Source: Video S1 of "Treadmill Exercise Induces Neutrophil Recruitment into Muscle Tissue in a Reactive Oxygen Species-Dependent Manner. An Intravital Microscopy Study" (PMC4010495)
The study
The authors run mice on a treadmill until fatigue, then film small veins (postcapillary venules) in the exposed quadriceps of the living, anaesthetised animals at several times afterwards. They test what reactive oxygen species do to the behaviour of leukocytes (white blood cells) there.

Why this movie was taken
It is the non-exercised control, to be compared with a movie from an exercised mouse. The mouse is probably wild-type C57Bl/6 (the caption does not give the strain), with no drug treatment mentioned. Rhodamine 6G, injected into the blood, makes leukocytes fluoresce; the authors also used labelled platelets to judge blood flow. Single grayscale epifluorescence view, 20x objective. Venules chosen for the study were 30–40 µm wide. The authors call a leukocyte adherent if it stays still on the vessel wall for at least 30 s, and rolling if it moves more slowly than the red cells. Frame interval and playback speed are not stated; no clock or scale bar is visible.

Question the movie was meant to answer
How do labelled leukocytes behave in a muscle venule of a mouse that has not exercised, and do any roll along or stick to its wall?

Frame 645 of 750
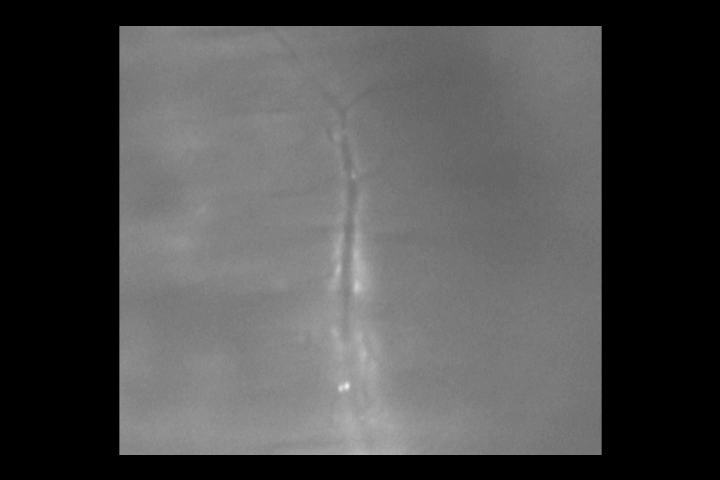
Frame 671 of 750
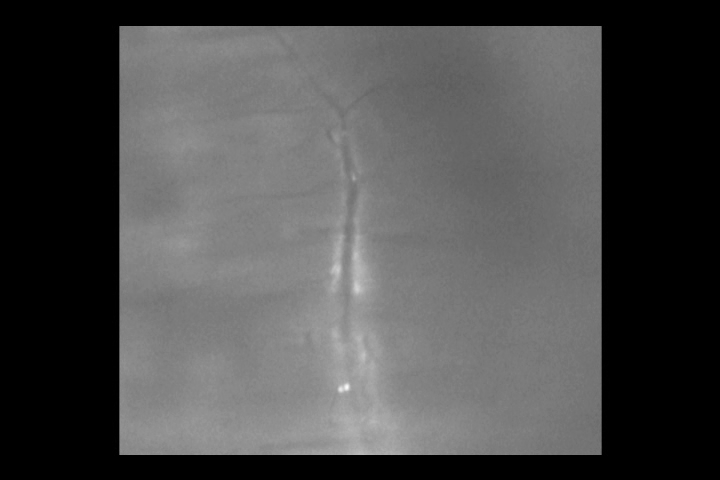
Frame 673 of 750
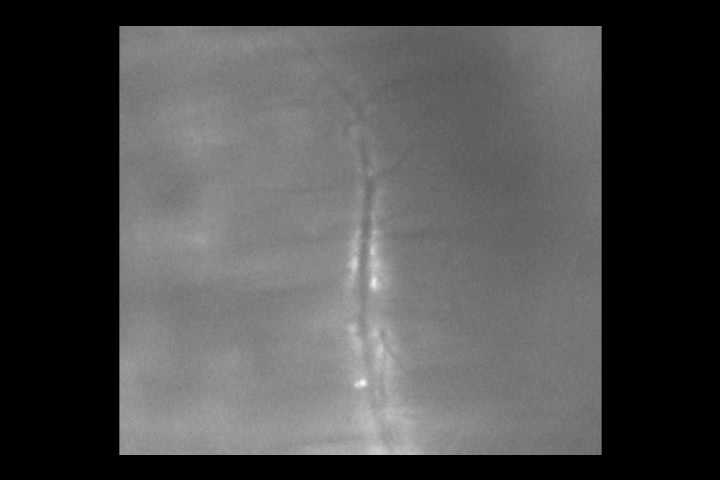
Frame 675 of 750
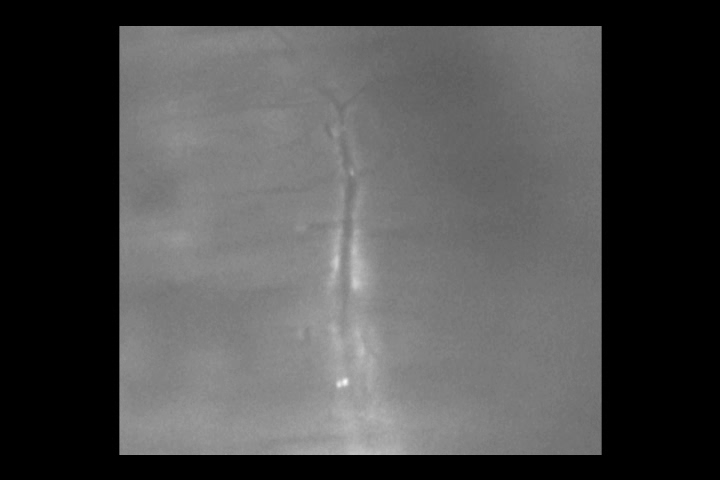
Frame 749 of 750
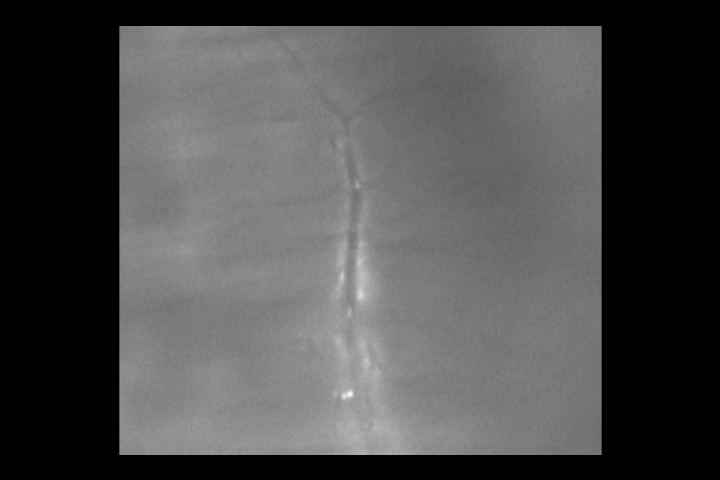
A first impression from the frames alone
A leukocyte decelerates and stops exactly at a side-vessel junction in resting muscle. Frames: a body enters near the fork, slows across the lumen, stops at the junction by about 641 and stays there to 749, keeping its place through the abrupt muscle jerk near 672. Knowledge: disturbed flow and red-cell collisions near capillary inlets favour wall contact. Inference: the junction may be a local capture site even at rest. The body is small, so a platelet-bearing particle or a cell wedged in the side vessel's mouth remains possible.

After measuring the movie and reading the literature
White blood cell halts beside a side branch
In a resting mouse muscle, one bright body, probably a white blood cell, enters a small vein from a capillary, slows within about ten frames and almost stops beside the mouth of another side branch until the film ends, but one stop cannot show that the branch caught it.

The question whether a side branch catches leukocytes in resting muscle cannot be tested here: there is one stop, no usable measure of local flow, no second label, and the film ends before the paper's 30 s rule for adhesion could be met.

The event itself is real. Of 5 clearly bright bodies tracked along this venule, 1 comes to a near-stop. It leaves a capillary stump just below the fork, not the fork itself, slows from 119 px at frame 631 to 129 px at frame 641, and is at 131 px near the end. It moves with the tissue through the jerk at frame 673. It is not perfectly still: it creeps downstream at 0.014 px per frame (95% interval 0.010-0.017) against 0.001 or less for fixed landmarks. It lies inside the main lumen, right of centre, lengthwise along the vein, so it is unlikely to be plugging the side vessel. It is probably a leukocyte, matching the early bright bodies in size and brightness, but a platelet clump is not excluded.

Does the position beside a branch mean anything? The evidence is mixed. For it, this was the only bright body that reached that branch, and it stopped within 1.5 px of it. The chance of lying so close to some side line is 0.19, 0.08 or 0.04 depending on how dark a line must be to count as a branch. These choices were made after seeing the event. Against it, a few faint streaks cross the same place without stopping, though they are too dim to identify. A second body enters from another capillary and also brakes, but keeps rolling; it happens to be near a dark line when the film ends, so it settles nothing. A third enters and passes through.

I prefer the ordinary reading: a cell leaving a capillary is brought to the wall and slows by rolling. Seen is the slowing; the cause is untested. Leukocytes are known to adhere preferentially just after the capillary-to-venule expansion (PMC6008471) and to reach the wall after expansions (PMC2740820). What is left as new is a single example in resting quadriceps beside a second branch.

The source paper plots resting rolling in all its rolling panels, and adhesion from about zero to about 1.7 cells per 100 um in controls. Its control image, Fig 4A, appears to be a frame near 699-703 of this passage, with this body visible and unlabelled. It does not discuss where cells stop.

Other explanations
1) Local capture at the branch mouth (first reader), 0.22. For: 1 of 1 bright bodies reaching this branch stops there, within 1.5 px of the branch line; chance 0.04-0.19 depending on which lines count. Against: post hoc, one event; some faint streaks cross y=130 without stopping (frames 75-110, 450-480), though these are too dim to be called leukocytes.
2) Platelet clump or platelet-bearing particle, 0.12. For: rhodamine labels platelets too; A covers 15-25 px2 at half maximum against 30-46 for B. Against: same size and brightness range as early fast bodies (14-38 px2) and C (21-24). No scale and no second channel.
3) Cell wedged in the side vessel's mouth, 0.04. Against: arrives along the main lumen, lies inside it, long axis along the venule, creeps downstream.
4) Artefact of drift, frozen frames, focus or compression, 0.02. Against: landmarks stable and body far above noise over many non-frozen frames.
Firm adhesion by the paper's 30 s rule is neither shown nor excluded.

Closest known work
Nearest, opened: PMC6008471. In inflamed mouse pial vessels, stably adherent leukocytes appear to sit preferentially after volume expansions, including the capillary-to-venule transition; in channels, collisions with other flowing cells most strongly set adhesion. Same: braking after a capillary inlet. What is left: one unreplicated example in resting, non-inflamed quadriceps, beside a second branch.
Opened: PMC2740820, leukocytes reach the wall just downstream of expansions in microchannels. Opened: PMC7928530, simulated tumour cells adhere more at bifurcations through force from red cells; different cell, simulation only.
Abstract only: PMC2217554, leukocytes roll and adhere in unstimulated mouse cremaster venules. Source paper PMC4010495, opened: control rolling and adhesion.

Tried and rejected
Registration option failed; a measurement script lost its printed output (figure only; repeated). First kymograph followed a wrong axis, redone by hand. Streak correlation as a flow test unusable. Persistent-bright maps of S2-S4 not usable for junction counts. Automatic linking cuts C's track at frame 703 where frames freeze; the kymographs show it going on to about y=290 by frame 708. It also misses dim bodies and one brief bright track near frames 193-200 at y 273-300, as well as the one leaving the segment at frames 1-8, so the 5 is a lower bound. My earlier statements that B slows with no clear branch nearby, and that chance proximity is simply 27-42%, did not hold up and are withdrawn. Fig 4A was matched by eye only. Searches 26, 33, 34 and 38 found no report of arrest at side branches in resting muscle; this is weak evidence of absence.

